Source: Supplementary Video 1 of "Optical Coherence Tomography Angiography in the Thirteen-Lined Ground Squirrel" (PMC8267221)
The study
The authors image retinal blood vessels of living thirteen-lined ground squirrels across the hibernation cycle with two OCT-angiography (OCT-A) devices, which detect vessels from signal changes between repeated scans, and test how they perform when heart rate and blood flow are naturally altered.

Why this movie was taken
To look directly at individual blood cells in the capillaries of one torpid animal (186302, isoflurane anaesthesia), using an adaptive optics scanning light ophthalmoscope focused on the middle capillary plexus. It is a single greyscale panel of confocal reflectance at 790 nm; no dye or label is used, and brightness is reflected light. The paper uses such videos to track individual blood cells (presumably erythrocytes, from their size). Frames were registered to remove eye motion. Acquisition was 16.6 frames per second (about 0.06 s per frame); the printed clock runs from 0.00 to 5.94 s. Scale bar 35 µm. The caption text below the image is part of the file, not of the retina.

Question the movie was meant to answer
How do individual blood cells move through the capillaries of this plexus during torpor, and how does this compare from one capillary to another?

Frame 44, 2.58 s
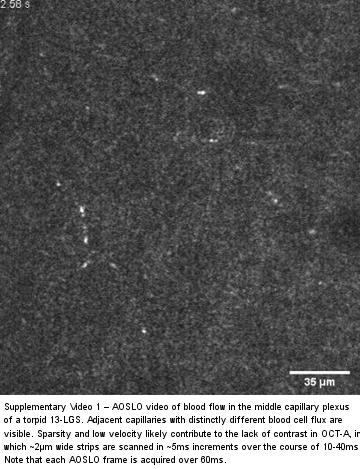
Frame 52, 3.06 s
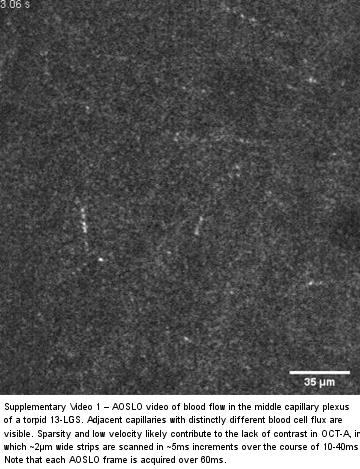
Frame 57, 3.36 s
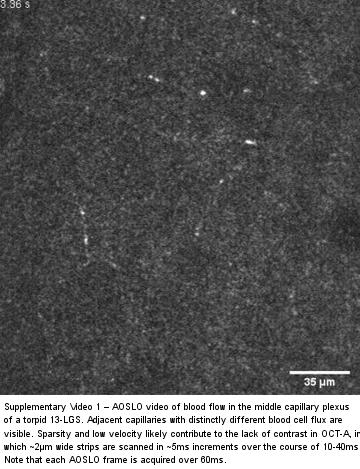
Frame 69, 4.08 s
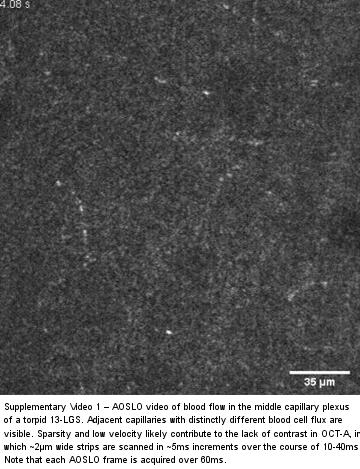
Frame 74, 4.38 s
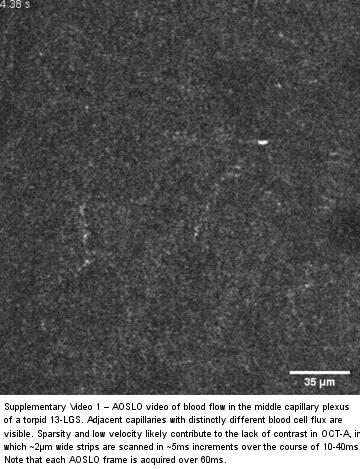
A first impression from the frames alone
A whole column of cells stops and restarts together, and a second slow capillary nearly stops with it. Seen: three reflectors hold their places from about 3.2 to 4.02 s and all move forward at 4.08 s. The slow cell in the straight capillary also creeps only a few µm over this time, while the left-hand branch and the central capillary keep passing cells. Known: in an unbranched single-file segment, one plug or a lost pressure drop stops every cell. Inference: a plug explains the upper column but not the second vessel, unless both share an inlet or outlet. A shared fall in local driving pressure would reach both. Leukocyte numbers in blood are known to fall strongly in torpor, which makes an unseen leukocyte plug a less obvious explanation than usual.

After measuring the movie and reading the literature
One retinal capillary's blood cells stop together
In a hibernating ground squirrel's eye, three bright blood cells in one tiny vessel halt together for about 0.7 seconds and restart together while faster vessels nearby keep flowing; whether a slow neighbouring vessel shares the cause cannot be told.

What cannot be tested comes first. The movie holds one complete stop in one capillary of one animal, with no ECG, no pressure and no map of vessels in depth. The cause of the stop is therefore inference.

The stop itself is real. Three of three bright cells in the upper capillary, 26-30 µm apart, arrive at 36-59 µm/s, nearly halt at frames 54-57, creep at 1-2 µm/s, and leave within about one frame of each other at frames 67-68. They are tracked in and out, and registration is good to a fraction of a pixel. Simultaneous restart is firmer than simultaneous onset, since one cell is dim before the stop. Three of three neighbouring vessels with a usable speed keep flowing at 115, 205 and 240 µm/s, while the same method returns zero for the stopped column. A field-wide pause is not the cause alone, although those vessels do slow later in the movie. Three other branches could not be measured well. A second stop of the column from frame 91 is secure in one of four cells only.

The first reader proposed that a second, straight capillary shares a pressure loss with the column. Its one cell does slow within 1-3 frames of the column, and it is slow again near the end, so both column stops overlap a slow phase there. But it fails to restart: 7.7±0.9 µm/s while the column runs at 39. It is also slow at frames 23-25 with the column moving, and surges to 68 µm/s at frames 35-42 when a column cell runs at 37. Speed correlations are no better than surrogates (p 0.26, 0.20; 0.58 detrended), though a weaker null looked favourable. Speeds in the straight vessel are noisy: two cells in it did not correlate with each other, so a null correlation cannot exclude coupling. I put a shared cause at about 30% and call the interpretation undecided.

The arrest may be a stuck cell or a pressure drop near zero. Quick arrest and release suit the first; the column's slowing suits the second. No plug is visible.

Figure 7E of the paper plots the straight capillary's cell, with its flattening after 3.2 s, under one straight line; the text describes variable flow. The column stop is not mentioned in what I read; Figures 5 and 6 and Supplementary Figures 1 and 2 are static and do not bear on it. The nearest known work, PMC8842443, shows by AOSLO in mouse retina that one stuck cell halts a whole branch. What remains new is a sub-second case in torpor without a visible plug.

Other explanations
1. Shared inlet or outlet pressure loss (first reader). For: near-coincident onset at frame 54, overlap at both column stops, r 0.42. Against: no shared restart, opposite changes near frames 35-42, surrogate tests null. About 30%. A vessel map and many stops would decide.

2. Field-wide pulse, heartbeat or breath as sole cause. Against: diagonal, central and right diagonal vessels keep 115, 205 and 240 µm/s. For a contribution: all three are slower in frames 70-90 (90, 150, 145 against 120, 245, 245 in frames 9-54), so a slow shared decline exists, and the straight and upper vessels may sit lowest on it. The paper gives 3-10 beats/min in torpor generally; this animal's rate is unknown. About 5% as sole cause.

3. Junction competition with the diagonal vessel. Raw correlation −0.58 (p 0.004), but −0.05 (p 0.81) after detrending; the junction itself is inferred from the projection. About 10%.

4. Artefact: fixed bright spots, registration, repeats. Against: cells are tracked in and out, sub-pixel stability, others moving. Under 3% for the main stop; much less secure for the dim cells of the second.

5. White cell or platelet plug: unseen and untested. The first reader's leukocyte argument was not tested.

Rivals 3 and 5 are forms of local loss of flow, so the numbers overlap.

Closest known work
Nearest: PMC8842443 (opened in passages). AOSLO of mouse retinal capillaries: 'a single stuck cell halts flow in an entire branch'; 9 stalls in 589 segments in normal mice, generally seconds to minutes, 2 of 9 repeating. Same: retina, AOSLO, whole branch halting and flowing again. Differs: mouse, stuck cell visible, longer. What is left as new: a stop under 1 s, cell by cell, in a torpid animal, with no plug seen.

PMC10495839 (opened in passages): two-photon stalls in mouse cortex, same cells staying in place along the segment, majority very short. Differs: brain, 0.57 Hz volumes.

PMC8267221 (source, opened): variable flow and the slow straight-vessel cell; no column stop.

PMC6516827 (opened in passages): mouse retinal cell speeds; stuck cells only as a lower bound. PMC4641192 (opened in passages): theory of the wall-cell gap.

PMC8962364, PMC12340613, PMC6750893: search abstracts only.

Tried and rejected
Circular-shift null for the two vessels (r 0.42): too few independent shifts; surrogate tests did not support it. Junction competition: lost after detrending. Field-wide stop: not seen in 3 of 3 measurable vessels. Whole-column second stop: only 1 of 4 cells secure, and 63 of 345 positions pass the same brightness test. Left trunk and left branch: no speed above the shuffled null. Straight vessel's restart time: fit unconstrained (62 to over 78), so mean speed used. Two same-vessel straight cells did not correlate (r −0.03, 15 frames), which shows that its short-window speeds are noisy and weakens every correlation with it, including those against a shared cause. A check opened an unrelated paper through a wrong id.

